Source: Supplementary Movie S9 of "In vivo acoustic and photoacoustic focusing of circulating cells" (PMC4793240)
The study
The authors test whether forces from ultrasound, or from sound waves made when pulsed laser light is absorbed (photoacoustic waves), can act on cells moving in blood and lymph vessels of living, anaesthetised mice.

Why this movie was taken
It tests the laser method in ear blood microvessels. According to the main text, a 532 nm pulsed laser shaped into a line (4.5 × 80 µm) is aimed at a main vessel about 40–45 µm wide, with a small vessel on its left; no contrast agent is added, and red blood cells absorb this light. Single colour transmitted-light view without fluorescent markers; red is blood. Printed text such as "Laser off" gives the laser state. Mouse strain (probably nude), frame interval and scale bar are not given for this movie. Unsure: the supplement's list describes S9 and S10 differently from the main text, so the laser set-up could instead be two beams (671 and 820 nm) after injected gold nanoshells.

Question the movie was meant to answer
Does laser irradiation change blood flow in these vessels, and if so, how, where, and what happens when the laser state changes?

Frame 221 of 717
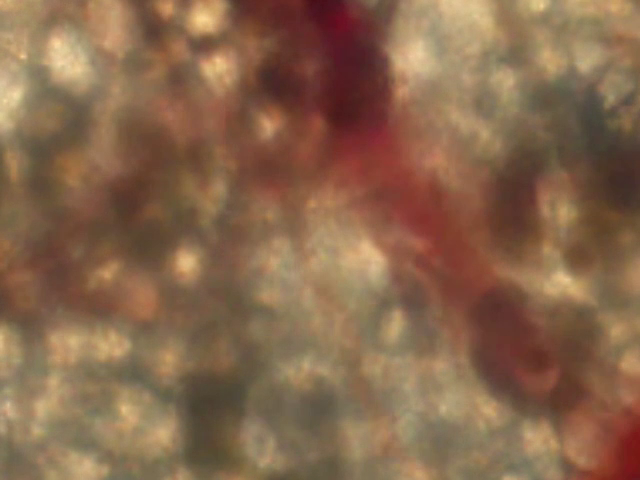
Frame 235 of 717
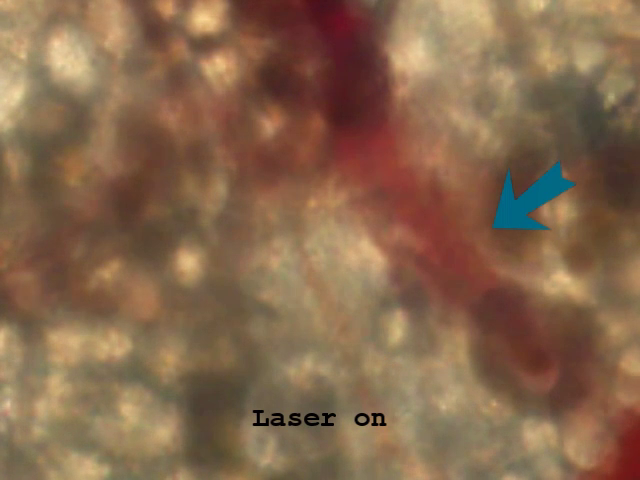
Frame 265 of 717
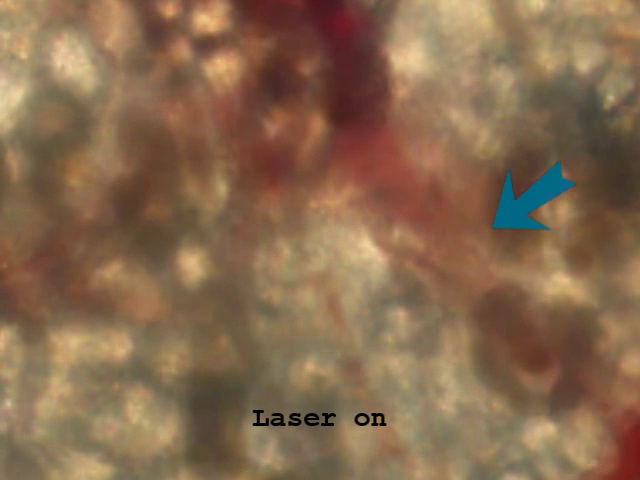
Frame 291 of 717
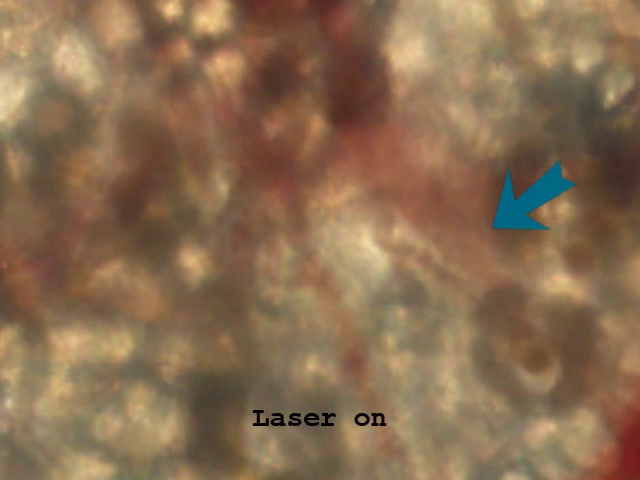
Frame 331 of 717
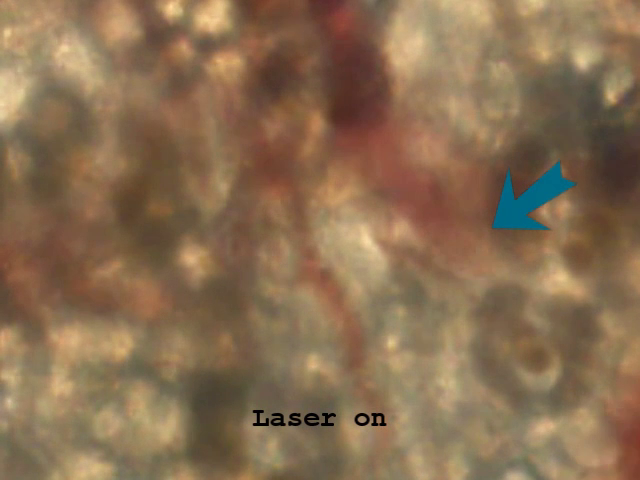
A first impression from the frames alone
Main vessel empties far-to-near under the laser, opposite to every front seen before it. Frames: the far segment is already pale at 265 while the near part of the middle stretch still holds blood. By 287-291 the far segment has almost no blood and the near segment has also paled. Pre-laser pale fronts (115-125, 195-219) and both later refills ran near-to-far. Inference: brief backflow, collapse of driving pressure with retreat of the column, or a constriction spreading upstream. Pressure acting only at the arrowed site would not predict loss at both ends. The delay after the label suggests a network or vessel-wall response rather than an immediate push on cells.

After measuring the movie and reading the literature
Vessel pales mid-way first, then far half empties backwards
In one vessel and one laser cycle, blood first faded near the marked spot, and about twenty frames later the blood left in the far half vanished in far-to-near order, which looks like a brief backward movement although no single cells could be followed.

What could not be tested comes first. This is one vessel in one laser cycle, with no sham, no tracked cells, and no record of where the beam fell or when it truly came on. Cause is therefore open.

The first reader saw the ear vessel empty from far to near after the laser label, and argued for a network or wall response over a local push. A space-time plot of blood redness shows two events merged into one.

The first starts mid-vessel. Blood fades earliest at about frame 249, where the arrow's line crosses or slightly beyond, for 7 of 7 thresholds. The loss then runs down the far half, reaching its end near frame 269; this order holds in 7 of 8 image variants. The near side also fades but its order is unresolved. The far end looked emptied first partly because it had been losing blood since before the label.

The second is the one the reader noticed. Between frames 271 and 279 the remaining blood in the far half vanishes from the far end back to the arrow, in 8 of 8 variants. Scanning the whole movie, strong reversed order appears in this episode in 8 of 8 variants; the only other hits, at starts 249-251, come from the upper band alone. Pre-laser pale fronts run the other way.

Does this mean backflow? Perhaps. A red bump appears nearer the arrow as the far part clears, above quiet noise in 7 of 8 variants. But ordinary pre-laser changes were larger in 8 of 8, and the near part paled at the same moment, which simple return of blood would not predict. A squeeze moving upstream, or spontaneous unsteadiness, already visible before the laser, could also fit. I put local block, wash-out and brief reversal at about 0.45.

Movies S10 and S8 also clear first near the marked site (2 of 2). S10 shows no sustained reversed emptying; S8 cannot test it. So the inference that the pattern excludes local action is not supported, because it starts locally; the inference of a brief reversal stays possible.

The paper reports reversible stopping and a push on cells. The passages read, Figs 1 and 5a, the supplement text and Fig. S13 give no emptying order or reversal. Ten searches found no report of this sequence. Backflow beyond a block is ordinary microcirculation, so what is left as new is modest: the timing and order in one vessel.

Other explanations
A. Spontaneous flow instability or plasma skimming coinciding with the label (0.27). For: two plasma fronts at 110-220 with no laser; far half already falling before 229. Against: onset is near the arrow, clearing is deeper, strong reversed order occurs in this episode and not before the laser. One cycle cannot exclude it.
B. Local or spreading vessel constriction or compression (0.2). For: about 20 frames between label and fading; near and far both pale; a squeeze running upstream would also give far-to-near loss. Against: cross-sections show fading over most of the width without clear wall-to-wall narrowing, but blur makes this a weak test.
C. Direct push from the beam to both sides with no network part (0.05). For: local onset; S8 and S10 open local gaps. Against: those gaps stay bounded while S9's far half empties.
D. Image artefact (0.03). Against: left-tissue drift below 1 px before frame 320, no jump at 249-291, stable colour outside the vessel.

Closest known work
Nearest: PMC4793240 (source, opened in passages): the same event, reported as reversible stopping at the beam; left over here are the place of first paling, the wash-out and the single far-to-near step.
PMC11406265 (opened in passages): laser injury of single brain capillaries gives constriction upstream within minutes and for weeks; same: a focal laser affects vessels away from the target; differs: injury, brain, no emptying front.
PMC8929553 (opened in passages): two-photon photothrombosis stops single vessels by clot; same: focal optical arrest; differs: dye and clot, no reversible cycle or reversal in passages found.
PMC5491995 (opened in passages): dye-laser vessel coagulation with haemoglobin vesicles; no emptying order.
PMC7431600 (opening seen in search only): conducted constriction in kidney arterioles.
That flow can reverse beyond a focal block is general knowledge, from memory and not tested.

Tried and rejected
One far-to-near front from the far end: rejected. Two symmetric arms from the arrow: near arm unresolved, 8 of 8 CIs span zero. Red bump as firm proof of backflow: rejected as proof; weaker than pre-laser changes in 8 of 8 variants, and the near part falls too. Reversed order being wholly unique in the movie: softened, starts 249-251 also appear in two upper-band variants. Retreat at 315-331 as a second reversed front: CI spans zero in 5 of 8 variants. Reversal test in S8: finds nothing to test. In S10, two crowded segments had more windows than the 12 printed, and one isolated window at frame 155 reached r=-0.87 outside the cleared gap. Drift, focus, colour, edits at 249-291: rejected. A check ended on an index error after the values used were printed. Matching Fig. 5a to S9 by eye failed. S1-S7 not opened.

